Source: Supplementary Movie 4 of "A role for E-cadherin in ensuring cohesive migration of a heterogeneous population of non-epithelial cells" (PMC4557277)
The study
The authors film the posterior midgut (PMG) of living Drosophila embryos, a tissue of mixed cell types that migrates during gut formation, and test what the adhesion molecule E-cadherin does in it. Two of the cell types are principal midgut epithelial cells (PMECs) and mesenchymal interstitial cell precursors (ICPs).

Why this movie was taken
It is an example of the wild-type movies used for tracking nuclei. PMG nuclei carry StingerGFP (white; single greyscale panel), driven by a Gal4 line in the midgut. There is no separate colour for each cell type; the authors sorted tracks by nuclear diameter (PMECs under 3.5 µm, ICPs over 5.5 µm). Two-photon imaging; each frame is a maximum projection of 2 slices of 1.5 µm, one frame every 2 min, 11 frames, starting at the initiation of germband retraction. No clock or scale bar is visible; embryo orientation is not stated. The authors shifted frames to offset overall movement before tracking; whether this file was shifted is not stated.

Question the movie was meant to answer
How do the nuclei of the posterior midgut move over time in a wild-type embryo, and how does the movement of larger and smaller nuclei compare?

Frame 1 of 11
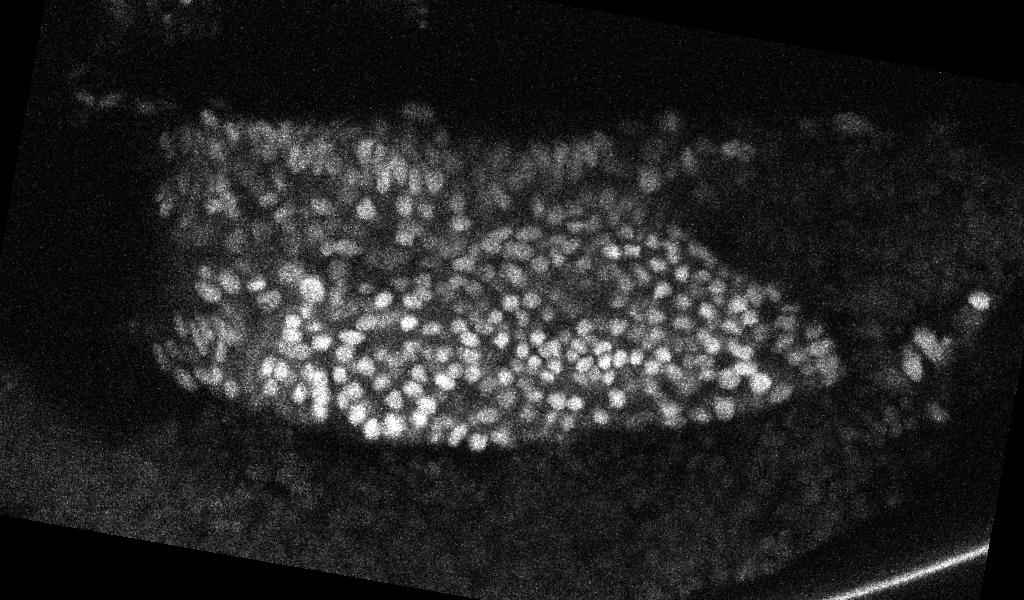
The posterior midgut is at the onset of germband retraction, its cells gathered in a crowded, cohesive mass rather than an orderly epithelium. StingerGFP marks nuclei only, and these lie several deep at irregular spacings, with a dense, brightly labelled group tapering to one end. This fits what is known from other work: midgut endoderm invaginates as an epithelium, loses that organisation through an epithelial–mesenchymal transition, then migrates over the visceral mesoderm before re-epithelialising to line the gut. PMECs build most of that lining, while ICPs travel in the interior and later give rise to interstitial cells.

Such a mixed population must rearrange without falling apart. E-cadherin is a candidate for holding the cells together while allowing neighbour exchange, and this wild-type embryo supplies the baseline for nuclear movement.

Nuclei here vary in apparent size, but without a scale bar or cell-type marker I cannot assign individual ones; a large profile could also be overlapping nuclei or a cell preparing to divide. Dimmer nuclei beside the dense group probably express less reporter, lie deeper, or belong to other tissues where the driver is active. The few separate nuclei beyond the tapered end are unidentified. One frame cannot yet show direction, speed or coordination.

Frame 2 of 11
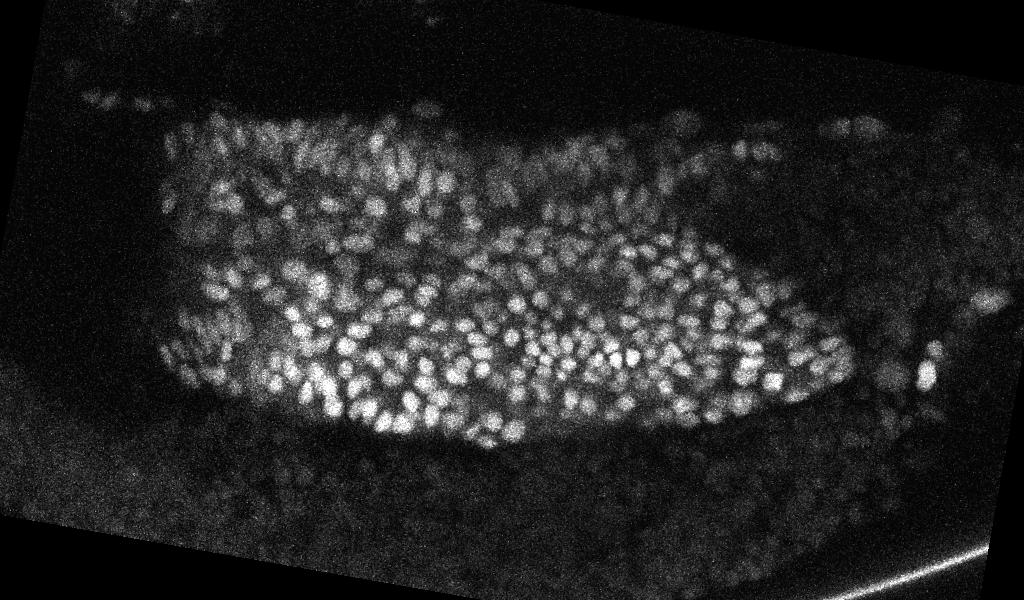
The posterior midgut is moving toward its tapered end, but not quite as a rigid block. Nuclei at the rear advance only about a third of a nuclear diameter in these 2 minutes, those near the front about three-quarters, so the tissue is lengthening slightly as it travels. Neighbours largely stay together, so the difference is spread smoothly along the mass rather than made by cells changing places.

The dimmer flank shows the same rear-to-front gradient. Because the driver is a midgut one, this flank is probably more posterior midgut lying deeper or expressing less reporter, so its shared motion does not show that surrounding tissue moves too. The separate nuclei beyond the tip shift the same way, but the faint, unlabelled tissue alongside the bright lower margin shifts slightly the other way, while the envelope-like line stays put. Simple drift of the whole embryo therefore does not explain the movement. Active migration over the mesoderm and passive transport by germband retraction both remain possible.

Nuclei gain or lose sharpness, probably by moving through the thin imaged slab. Larger and smaller profiles show no clear difference in motion yet.

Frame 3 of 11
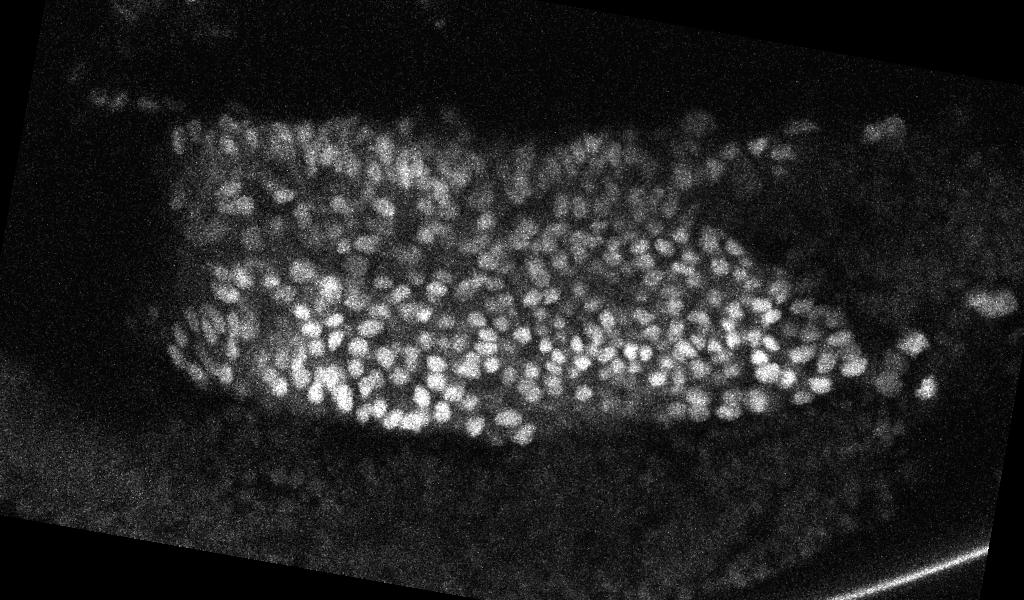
The posterior midgut continues advancing as a cohesive body toward its tapered end. Interior nuclei move roughly two-thirds to one nuclear diameter in these 2 minutes and those at the rear about half, while recognisable interior pairs stay together. Contacts or shared confinement are therefore probably keeping neighbours in step, though nuclei alone cannot show whether E-cadherin is responsible.

The fastest nuclei are at the leading end of the dimmer flank, where a thin strand advances more than one diameter and begins to catch up with the bright tip. If the flank is midgut, as seems likely, this would be a second leading edge extending beside the first.

Ahead of the tip, a dim, unidentified nucleus barely shifts, so the leading midgut nuclei close on it, and the unlabelled tissue along the lower margin again slips backward. The midgut is thus moving relative to its surroundings; this could come from active migration or from tissue flow that runs in opposite directions during retraction.

Within the mass, some neighbours move slightly closer or change angle, which suggests limited jostling, or slight depth changes, rather than clear neighbour exchange. Larger and smaller profiles still travel together.

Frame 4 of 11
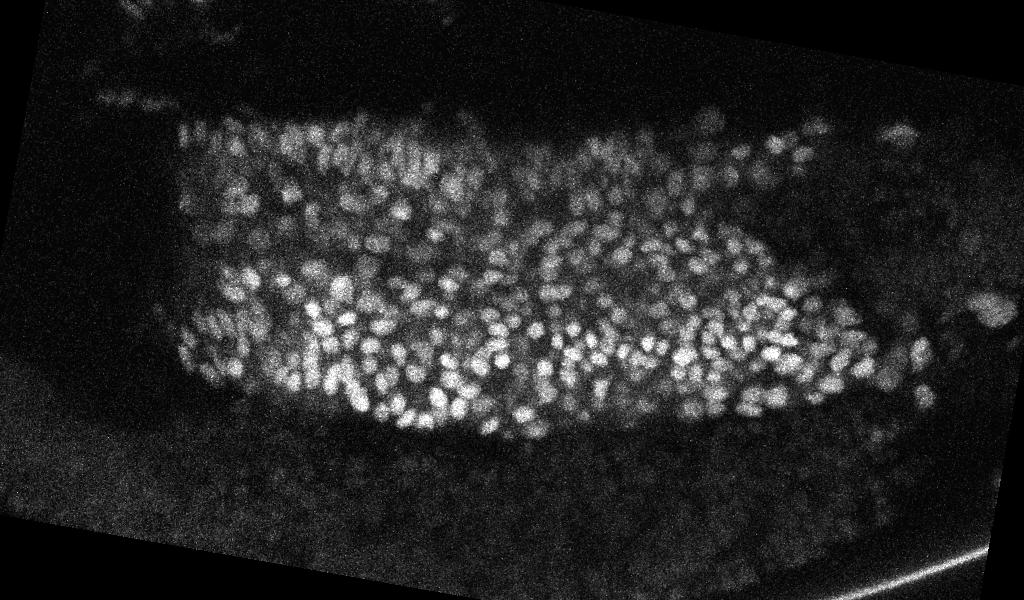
The posterior midgut keeps moving toward its tapered end, now a little faster toward the front: nuclei in the front half advance about one nuclear diameter or slightly more in 2 minutes, those at the rear edge about half. Clusters near the lower edge keep their arrangement, so most cells still travel with their neighbours while the tissue as a whole lengthens. Two large profiles in the rear half advance about as far as the small nuclei beside them. If profile size reflects cell type, larger nuclei are not moving independently here.

The leading cells close further on the separate nuclei beyond the tip, two of which barely advance this time although they moved with the mass at first. The unlabelled tissue beside the lower margin slides backward by up to about half a diameter. Both strengthen the case for midgut moving relative to its surroundings, but still cannot separate active migration from opposed flows set up by germband retraction.

The leading strand of the dimmer flank again advances slightly more than one diameter, and farther back in the flank one nucleus gains a fraction of a diameter on its neighbours. This probably reflects local slippage between cells or a different depth; I see no clear neighbour exchange.

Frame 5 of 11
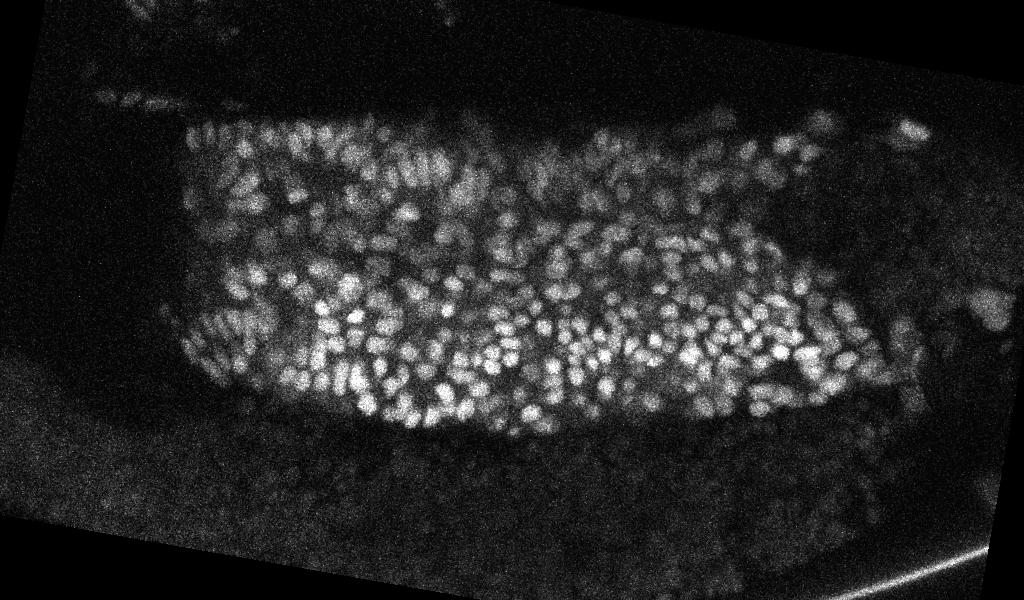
The posterior midgut advances only about half a nuclear diameter in these 2 minutes, clearly less than in the last interval, and it does so evenly from rear to front. The unlabelled tissue beside the lower margin moves backward farther than before, by about the same amount that the midgut lost. The slowdown is therefore probably a small shift of the whole embryo; relative to that neighbouring tissue the midgut keeps its pace. Interior pairs and lower-edge clusters remain recognisable, again favouring collective movement over frequent neighbour exchange.

Behind the tip, a bright group pulls slightly away from the pair at the lower margin, and a nucleus-free space about one nuclear diameter wide appears between them. The cells are probably sliding slightly or shifting in depth. With only nuclei labelled, the space could be cytoplasm or a nucleus outside the slab, so it does not show broken contacts.

The separate nuclei just beyond the tip become dim and less distinct, probably because they change depth as the midgut approaches; a farther nucleus stays almost still. Larger profiles still show no clear speed difference from smaller neighbours.

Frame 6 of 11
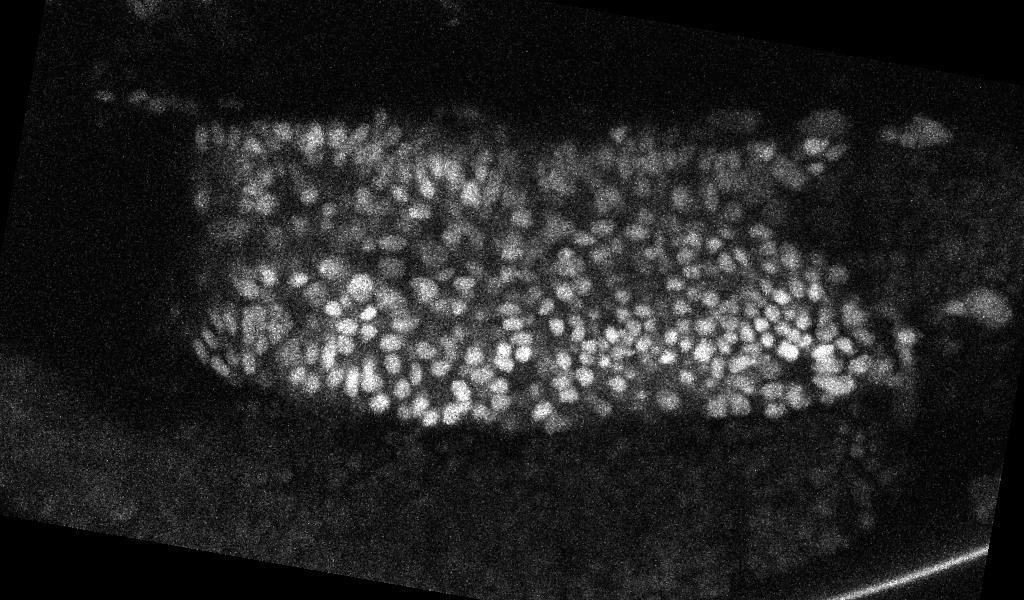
The posterior midgut is carried forward by about three-quarters to one nuclear diameter in most places, faster than in the last interval, while the unlabelled tissue beside it slips back less. As with the slowdown, much of this change is probably a shift shared by the whole embryo. The rear edge gains about two-thirds of a diameter, slightly less than the interior, so any stretching of the main mass is small.

The leading strand of the dimmer flank is the exception: its front nuclei jump forward by well over one diameter, so this part extends beyond the cells behind it and closes the lead held by the bright tip. Active crawling along the mesoderm or locally faster tissue flow could do this, and nuclei alone do not say which.

Near the middle of the lower margin, two nuclei seem to gain about half a diameter on a bright group beside them, though matching is less certain there. The nucleus-free space behind the tip persists and travels with its neighbours, so it is not a tear that keeps widening. Just beyond the tip, one dim nucleus brightens again but hardly advances, so the midgut closes on it; the brightening supports a change in depth. A large, rounded profile in the rear half keeps pace with the small nuclei below it.

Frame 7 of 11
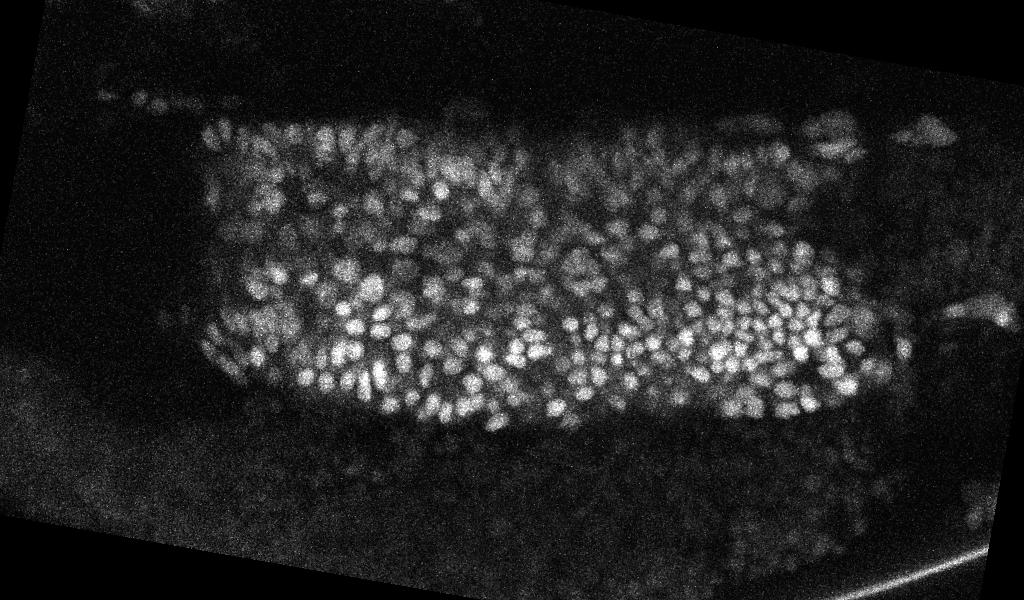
The posterior midgut keeps travelling toward its tapered end, most matched nuclei advancing about three-quarters of a diameter or slightly more, but the lower tip now falls behind. Nuclei there gain about half a diameter or less, so cells arriving from behind begin to pack against them. They may be meeting resistance, pausing or changing depth. The leading strand of the dimmer flank keeps advancing by about one diameter.

The rear edge also keeps up, while a sparse row of nuclei behind the mass hardly moves and the unlabelled tissue along the lower margin slides backward. This is therefore movement relative to other structures, not simple whole-embryo drift, though it does not separate retraction-driven flow from active migration.

Near the middle of the lower margin, several nuclei also shift slightly inward while a bright nucleus appears at the edge. Neighbours are probably adjusting in depth and spacing, with the newcomer entering the slab; a compact interior cluster stays together.

A large nucleus in the rear half again matches the small ones below it. A broad, mottled profile near the centre has become clearer, but could be overlapping nuclei, so I would not call it an ICP. The separate nucleus just beyond the tip barely advances.

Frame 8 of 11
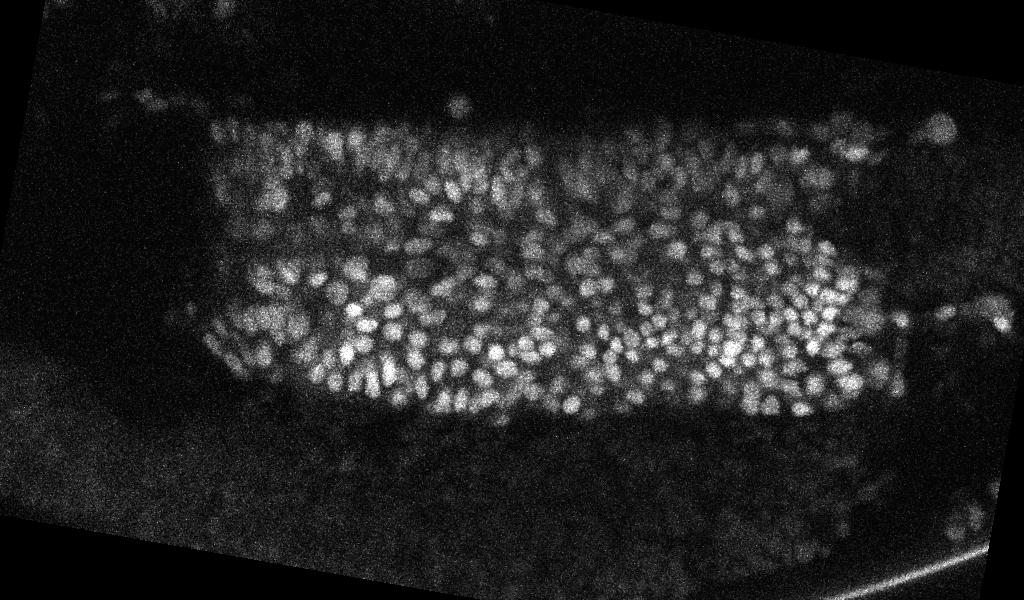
The posterior midgut keeps moving forward as one mass, but its leading end advances more and more unevenly. Most matched interior nuclei gain about three-quarters to one diameter. The front shoulder nearest the dimmer flank gains slightly more, whereas nuclei at the lower tip, already lagging, now gain a third of a diameter or less, leaving the front blunter. Cells at the lower tip are probably meeting resistance, pausing or being overtaken by neighbours; a change in depth could contribute.

Nuclei following the slow tip cells close up behind them, and the nucleus-free space there is now largely occupied. This fits local packing within a cohesive tissue and further weakens the idea of a tear, though a nucleus may simply have entered the slab.

The broad, mottled profile near the centre resolves into a smaller dim profile with two small nuclei below it, so it was more likely an overlap than one large ICP nucleus. A large nucleus in the rear half still keeps pace with small neighbours.

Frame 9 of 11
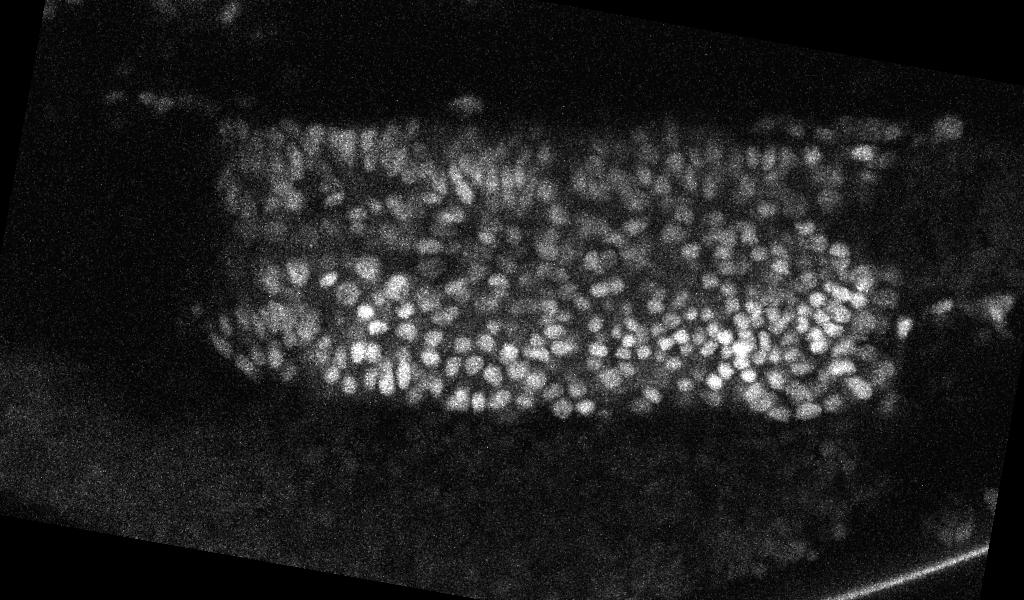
The posterior midgut keeps moving as one body at an unchanged pace, with most matched nuclei advancing about three-quarters of a diameter. The lower tip still lags: one or two nuclei there gain about two-thirds of a diameter, but most gain less than half, and the foremost edge of the mass hardly advances. The hold-up has therefore lasted several minutes, which makes a passing depth effect less likely and a persistent brake or crowding at the tip more likely. The shoulder beside the dimmer flank gains more than one diameter, so the front becomes blunt, while the separate nuclei ahead barely move.

In the rear half, the bright cells along the lower side advance slightly farther than the dimmer flank, hinting at weak shear between them, though depth could contribute. Two nuclei near that margin draw together and become level; they were already separate, so this is close packing rather than a division. Farther forward, a compact group loosens as one or two of its nuclei appear to lag, consistent with slippage without clear neighbour exchange. Several large nuclei in the rear half again match adjacent small ones, favouring shared transport.

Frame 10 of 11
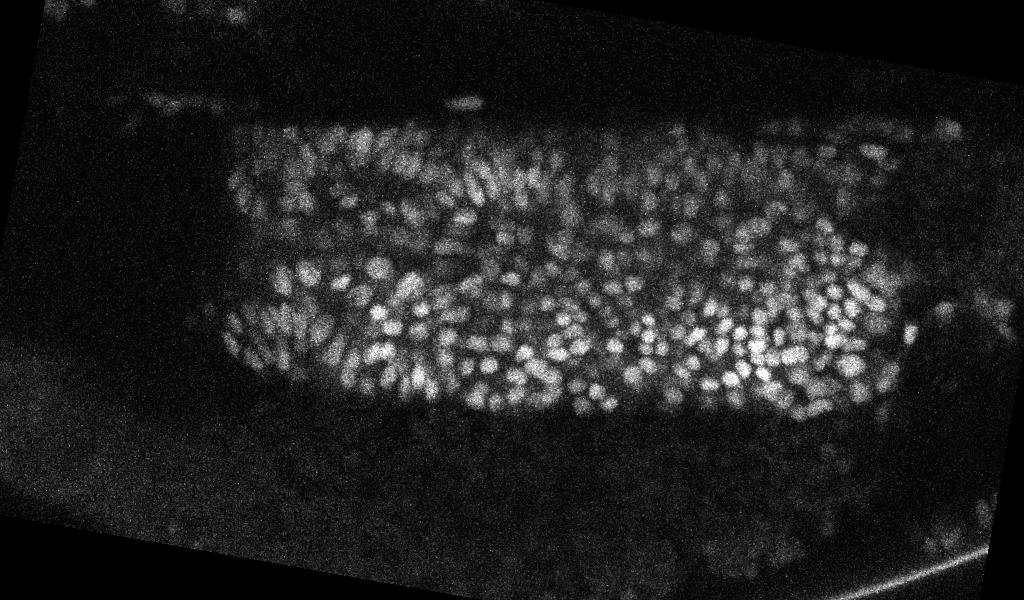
The posterior midgut is still moving forward as one body, but its speed varies strongly along its length. Near the middle of the lower margin, nuclei advance about one and a quarter diameters or slightly more, while those toward the rear edge gain about three-quarters. At the lower tip several gain half a diameter or less, extending the lag seen there over the last few intervals. The middle is therefore pulling slightly away from the rear and crowding the front, the same rear-to-front difference that appeared in the first minutes, now combined with a braked tip.

The shoulder beside the dimmer flank again outpaces the lower tip, which suggests uneven flow or local resistance. Behind the front, a compact cluster of small nuclei travels almost unchanged, while a brighter group ahead of it opens into distinct nuclei, consistent with slippage or depth change.

Some large profiles at the lower tip lag behind small interior nuclei, but position and uncertain matching confound this, so it does not show a size effect.

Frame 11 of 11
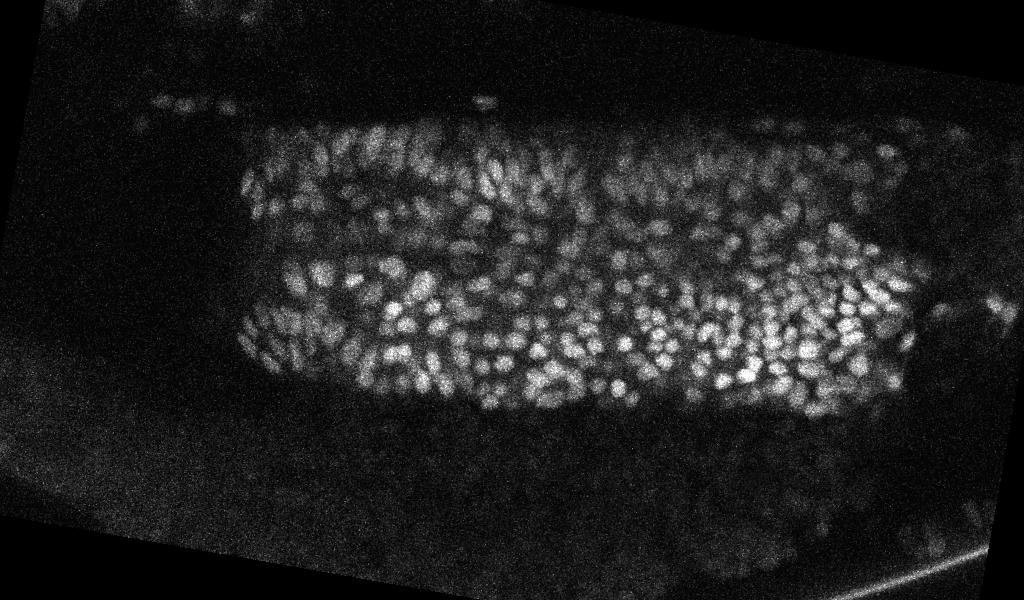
The posterior midgut ends the movie still being carried forward as one body, but its cells now slip more clearly past one another. A small group on the lower margin advances about one and a half nuclear diameters, while the compact cluster just inside it gains about three-quarters. The rear half and dimmer flank gain about one, so the lag of the rear has paused, and sliding along the lower margin accounts for most of the uneven speed here. Both groups keep their internal arrangement, suggesting that small sets of adherent cells move together, though nuclei cannot show their contacts.

Behind the fast group, nuclei round up into a clearer ring around a nucleus-free centre that was already partly visible. This could be close packing or a rosette, or depth overlap. The lower tip still gains only about half a diameter, and the leading cells now abut a nearly stationary nucleus there.

Large rear nuclei again match nearby small ones, while small nuclei differ widely among themselves. Over these 20 minutes, position predicts speed better than size; comparing PMECs with ICPs needs the measured tracks.

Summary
The posterior midgut moves as a cohesive but loosely ordered cell population. From other work, its cells lose epithelial organisation, migrate over visceral mesoderm and later re-epithelialise; none of these transitions is visible here. From 0 to 20 min, the StingerGFP-labelled nuclei advance toward the initially tapered end, mostly by half to one nuclear diameter per 2 min. Nuclei in the rear half travel roughly six to eight diameters in total. The dimmer flank, probably also midgut, travels too, and its leading strand is fastest: nearly ten diameters between 2 and 20 min, against about four for the bright tip.

The mass deforms as it goes. The rear edge lags behind the middle in most intervals, the bright lower margin moves inward by one to two diameters, and from about 10 min the lower tip slows to half a diameter or less per interval while cells pack behind it and the opposite shoulder catches up. Neighbours largely stay together at first; later, small groups along the lower margin slide past those inside. Unlabelled tissue beside that margin slips backward throughout near the front, nuclei just ahead of the tip soon stop advancing, and the envelope-like line stays fixed. The midgut therefore moves relative to its surroundings, but this does not separate active migration from opposed tissue flows during retraction.

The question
The movie answers this partly. Wild-type midgut nuclei move directionally and collectively, with local differences in speed: compare frames 1, 4, 6, 9 and 11. In every interval the largest and smallest nuclear profiles that could be matched advance equally to within about a tenth of a diameter, whereas position changes speed two-fold or more. This agrees with later wild-type tracking, in which both PMECs and ICPs migrate directionally and in a coordinated way (PMC8167899), and with the view that ICPs are attached to PMECs and carried along (PMC9281564). It does not by itself show that the two types move alike: cell types are unlabelled, overlap and optical sectioning distort diameter, and only some nuclei can be matched. Shared transport could also hide differences in migration, so the comparison needs tracks with tissue motion subtracted.

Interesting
First, the tapered front becomes blunt between frames 1 and 11 as the lower tip lags and the shoulder and flank overtake it. The tip cells may meet resistance from tissue ahead, or flow may be uneven. I am confident of the shape change, not its cause. Labelling mesoderm and membranes, then slowing retraction or ablating tissue ahead, would help separate these.

Second, nuclei near the lower margin form a ring around a nucleus-free centre in frame 11. It could be a transient rosette that lets neighbours exchange, or just depth overlap. My confidence is low. Deeper stacks with membrane and E-cadherin markers would show whether cells meet at a shared vertex and resolve into new contacts.

Third, elongated nuclei stand side by side along the outer edge of the dimmer flank (frames 9 and 11), unlike the rounder nuclei inside. They may be PMECs lining up: PMECs travel on the outside of the cluster, against the mesoderm (PMC8167899), and begin to repolarise behind the migrating front (PMC9281564). A neighbouring tissue is also possible. The arrangement is fairly clear but their identity is a guess; PMEC, polarity and mesodermal markers would test it.

